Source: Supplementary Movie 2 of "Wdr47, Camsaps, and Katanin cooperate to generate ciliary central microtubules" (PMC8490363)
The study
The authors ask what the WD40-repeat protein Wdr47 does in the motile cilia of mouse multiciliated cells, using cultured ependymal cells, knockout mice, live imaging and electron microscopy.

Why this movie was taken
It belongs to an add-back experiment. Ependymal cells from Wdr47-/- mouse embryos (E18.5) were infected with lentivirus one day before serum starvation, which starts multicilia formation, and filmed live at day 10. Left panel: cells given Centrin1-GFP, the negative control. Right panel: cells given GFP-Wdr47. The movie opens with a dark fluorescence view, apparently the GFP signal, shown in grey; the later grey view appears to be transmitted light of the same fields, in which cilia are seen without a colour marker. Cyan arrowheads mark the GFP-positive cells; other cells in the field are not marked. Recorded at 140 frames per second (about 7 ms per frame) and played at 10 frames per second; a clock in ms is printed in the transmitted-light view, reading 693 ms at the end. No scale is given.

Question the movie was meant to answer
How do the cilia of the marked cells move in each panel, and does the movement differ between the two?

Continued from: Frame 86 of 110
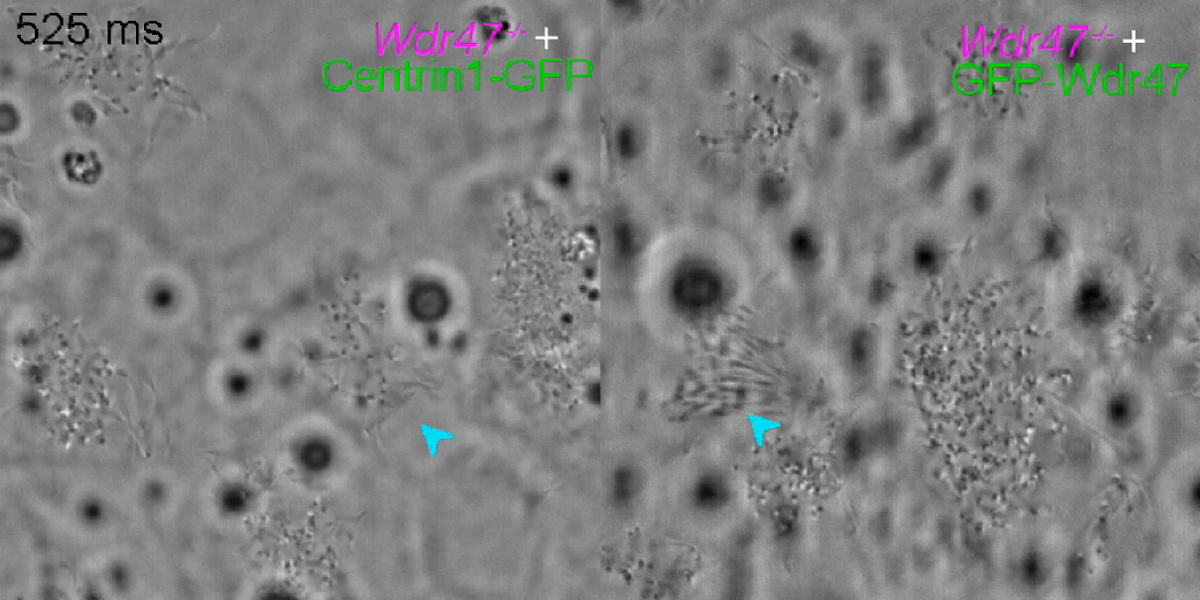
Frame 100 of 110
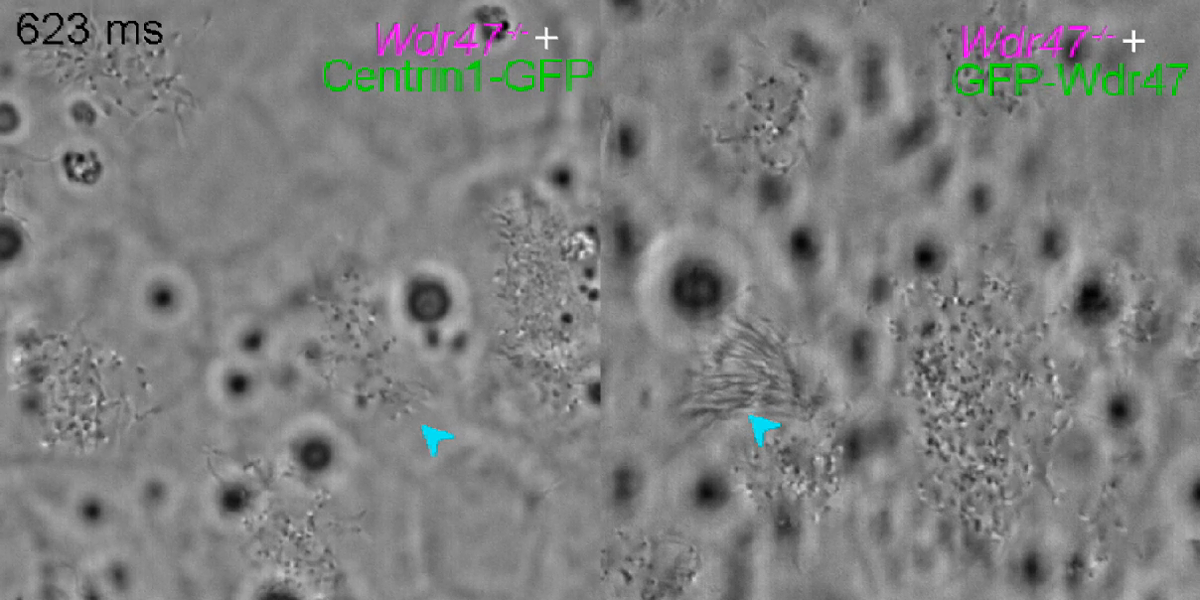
The cell with GFP-Wdr47 adds two strokes on the same axis, so its cilia keep both their bending plane and their group timing. They shorten into dots and short streaks by 539 ms, lie out as long arcs at 560-574 ms, shorten again at 588-609 ms and are fully fanned at 623 ms. Eleven strokes since 35 ms still average about 53 ms, or 18-19 per second.

The large dotted neighbour shows long cilia along its near edge at 560-588 ms, then at a different margin at 609 ms, so its cilia reach outward on different sides at different times, which fits circling better than one shared plane. In the control panel the Centrin1-GFP cell lets single cilia be followed round: the flank tip is at the side of its ring at 539 ms, at the top by 567 ms, at the bottom near 595 ms and back at the side by 609 ms, while the far-end cilium points sideways at 546 ms, straight out at 567-574 ms and sideways at 602 ms. Those turns take about 80 and 65 ms, or 12 and 15 per second, both slower than the tuft. In the same system, ependymal cilia that lose distal central microtubules through Jhy deficiency also rotate and slow down (PMC12979858), so a slower circling beat is a plausible result of a missing central pair.

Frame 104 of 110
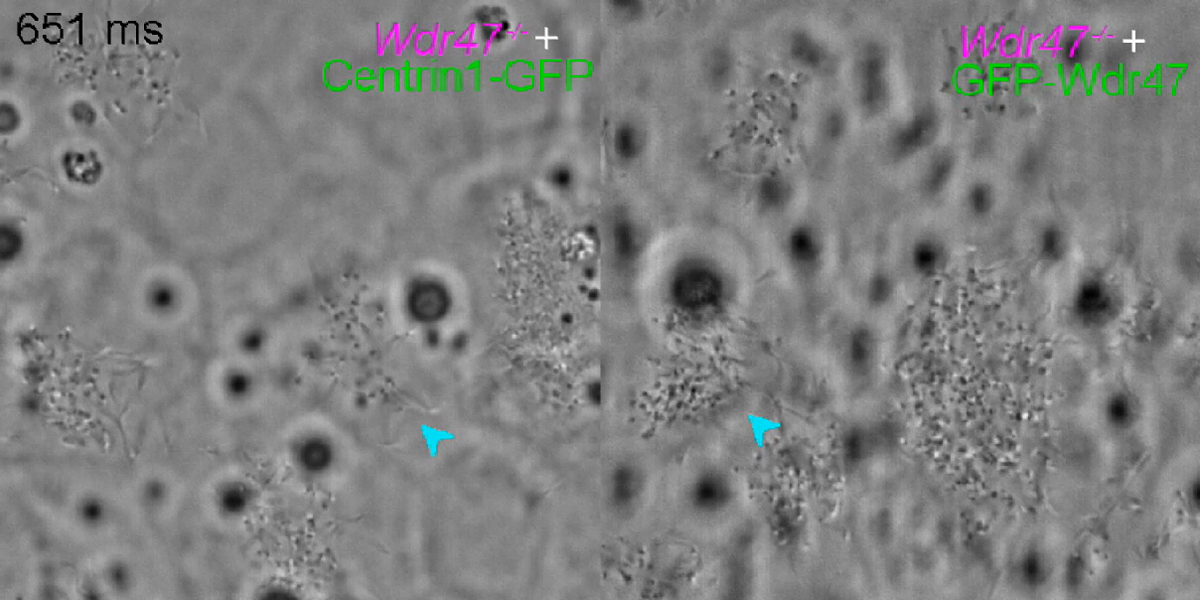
The cell with GFP-Wdr47 reverses its stroke, bringing its cilia up from the extended position as the opposing dyneins probably take over. The long fan at 623 ms starts to break up at 630 ms, becomes streaks by 637-644 ms and is mostly dots by 651 ms. The dots gather on the side away from the arrowhead, beyond the GFP-Wdr47 patch of the opening view, while the fan reached past that patch on the arrowhead side. If the patch marks the ciliary bases, the cilia swing across them, leaning to one side and then the other. A few thin, curved shafts still lie on the arrowhead side at 644-651 ms, so the group moves together but not perfectly in phase. Fan to dots takes about 28 ms, about half the cycle.

The Centrin1-GFP cell keeps its dots, and a long marginal cilium carries its tip round the side near the arrowhead between 637 and 651 ms while the flank tip crosses the top of its ring. Its unmarked neighbour splays long edge cilia again at 644-651 ms. These cilia without Wdr47 go round their bases individually, where the restored tuft crosses its own as one group.

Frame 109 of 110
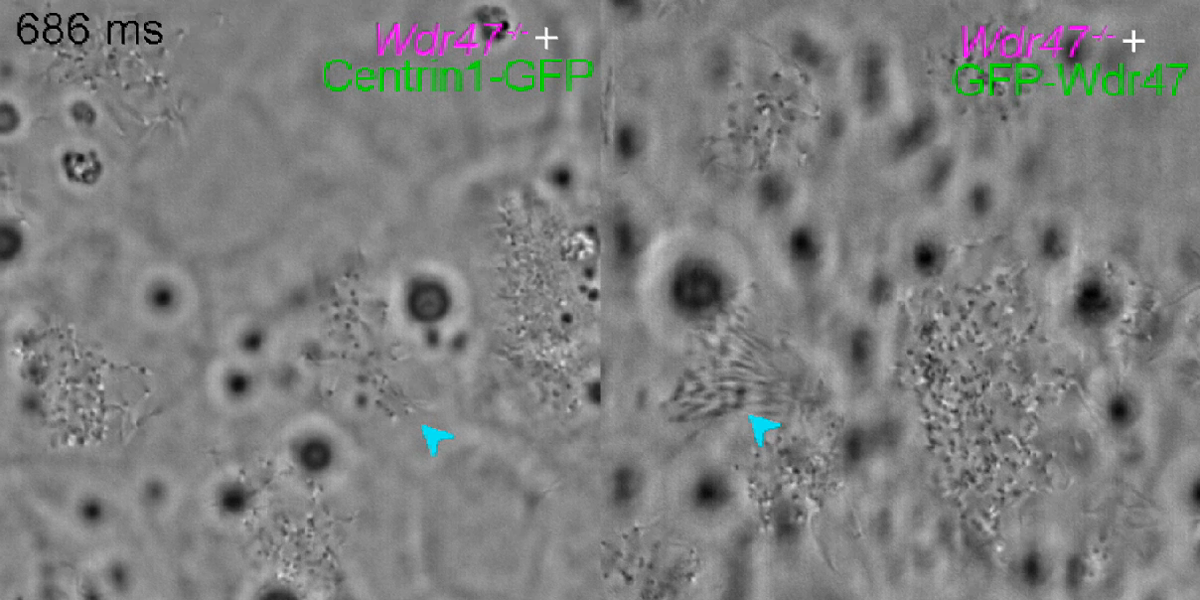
The cell with GFP-Wdr47 completes its twelfth stroke, keeping the same axis and tempo. Its cilia pass from dots at 651 ms through streaks at 658 ms and short dashes at 665 ms to a parallel fan at 672-679 ms, then begin to break up by 686 ms. The average stays near 53 ms, or 18-19 beats per second. The profiles move toward the arrowhead at each step from 651 ms, so the streaks are part of the forward sweep; extension takes 21-28 ms and the return before it took about 28 ms. The half-strokes are nearly equal, and the power stroke cannot be named from timing.

The Centrin1-GFP cell still circles: a marginal cilium swings from the arrowhead side at 651 ms to the opposite slant by 665 ms, the far-end cilium points sideways at 672 ms, and the flank tip rounds the bottom of its ring at 672-679 ms. The large Wdr47-lacking neighbour of the tuft again reaches outward on different sides without a fan. Restoring Wdr47 therefore accompanies a shared planar beat in the marked cell alone. Other work reports that Wdr47-deficient ependymal cilia lack the central pair (PMC11781205), so Wdr47 probably acts by building it, but this movie cannot show axoneme structure.

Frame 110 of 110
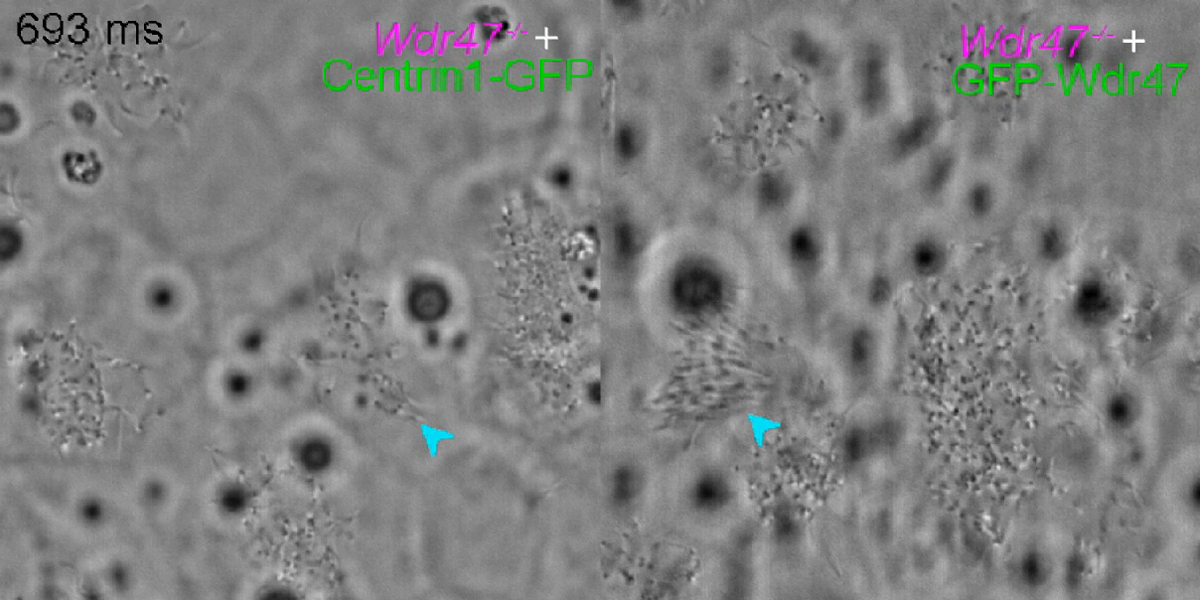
The cell with GFP-Wdr47 ends the movie partway through another reversal. In 7 ms its long profiles, already breaking up, become shorter streaks that are still nearly parallel and have drawn farther back from the arrowhead side, across the GFP patch of the opening view. The dyneins that bend the cilia the other way are probably taking over, and the tuft holds its common axis as it lifts out of the extended position. Because it has not yet reached the dotted stage, this last return cannot settle which half is the power stroke.

The Centrin1-GFP cell keeps its dots, and its far-end cilium has come round to point straight out once more, about 20 ms after it lay sideways. The dotted cells near the Wdr47 tuft still do not join its swing. Across the movie, then, cilia lacking Wdr47 stay motile and, where single ones can be followed, travel in loops, while the marked cell given Wdr47 beats back and forth as a group. That supports a role for Wdr47 inside the cell that makes it, plausibly in the central pair, but rests on one marked cell per panel.

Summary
Ependymal cells move cerebrospinal fluid with many cilia, whose dyneins slide the outer doublets; in other 9+2 cilia, the central pair and spokes help keep bending planar. Without Wdr47, the Centrin1-GFP cell has still made many basal bodies (frame 1) and cilia. From 0 to 693 ms many of its cilia stay as end-on dots, and those that can be followed go round: one flank tip traces a small closed ring about 12 times per second and a longer cilium at the far end loops about 15 times per second, in the same rotational sense but out of step. Its cilia never lie down together. Unmarked cells in both panels are active too, reaching cilia outward on different sides at different times, which fits circling.

The GFP-Wdr47 cell alternates between dots or short streaks (168, 329, 651 ms) and a long, parallel fan (35, 84, 140, 301, 357, 462, 623, 672 ms). Twelve cycles average about 53 ms, or 18-19 beats per second, along one axis and largely in phase, as expected if dyneins on opposite sides of each axoneme take turns. Its two half-strokes last nearly the same time, about 26 and 29 ms, so the power stroke could not be identified.

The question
The movement clearly differs. The GFP-Wdr47 cell swings its cilia back and forth as a group: fans at 133 and 623 ms (frames 30, 100), mostly dots at 329 ms (frame 58). The Centrin1-GFP cell circles single cilia: its flank tip goes once round between 49 and 126 ms (frames 18-29). Unmarked cells near the GFP-Wdr47 tuft never fan, so a culture difference is an unlikely explanation. The paper's Supplementary Movie 1 shows the same contrast without add-back: ring-like paths in Wdr47-/- cells and streak-like sweeps in Wdr47+/+ and Wdr47+/- cells.

Overall the answer is good for these cells: planar beat with Wdr47, rotation without it. The limits are that only a few control cilia can be followed all the way round, the control cell is sparsely ciliated, and each panel has one marked cell. The mechanism is not visible here; other work reports that Wdr47-deficient ependymal cilia lack the central pair (PMC11781205) and that losing these microtubules makes multicilia rotate (PMC12979858).

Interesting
1. Cilia touching the GFP-Wdr47 tuft do not adopt its beat: they cycle at about 11 per second beside a tuft at 18-19. Shared flow therefore appears insufficient to impose planar beating or its tempo over this period; confidence is fairly high for this cell. Imposing oscillating flow on Wdr47-/- cells while tracking single cilia would test it.

2. The GFP-Wdr47 cilia share direction and phase as well as a planar beat. Wdr47 might influence basal body alignment, or planar beating might let neighbouring cilia align and synchronise; confidence in either cause is low. Basal-foot orientation could be compared in rescued and unrescued cells before and after beating starts, and with dynein blocked.

3. Cilia lacking Wdr47 keep a rhythm, but different cilia and cells have different ones, mostly about 7 to 15 cycles per second, while nearly all of the rescued tuft shares one. Wdr47 may therefore affect tempo and its uniformity as well as path, as Jhy loss slows rotating ependymal cilia (PMC12979858); confidence is moderate, since one rescued cell was filmed. Faster filming of single cilia with labelled tips, across many cells, would measure both frequency and trajectory.

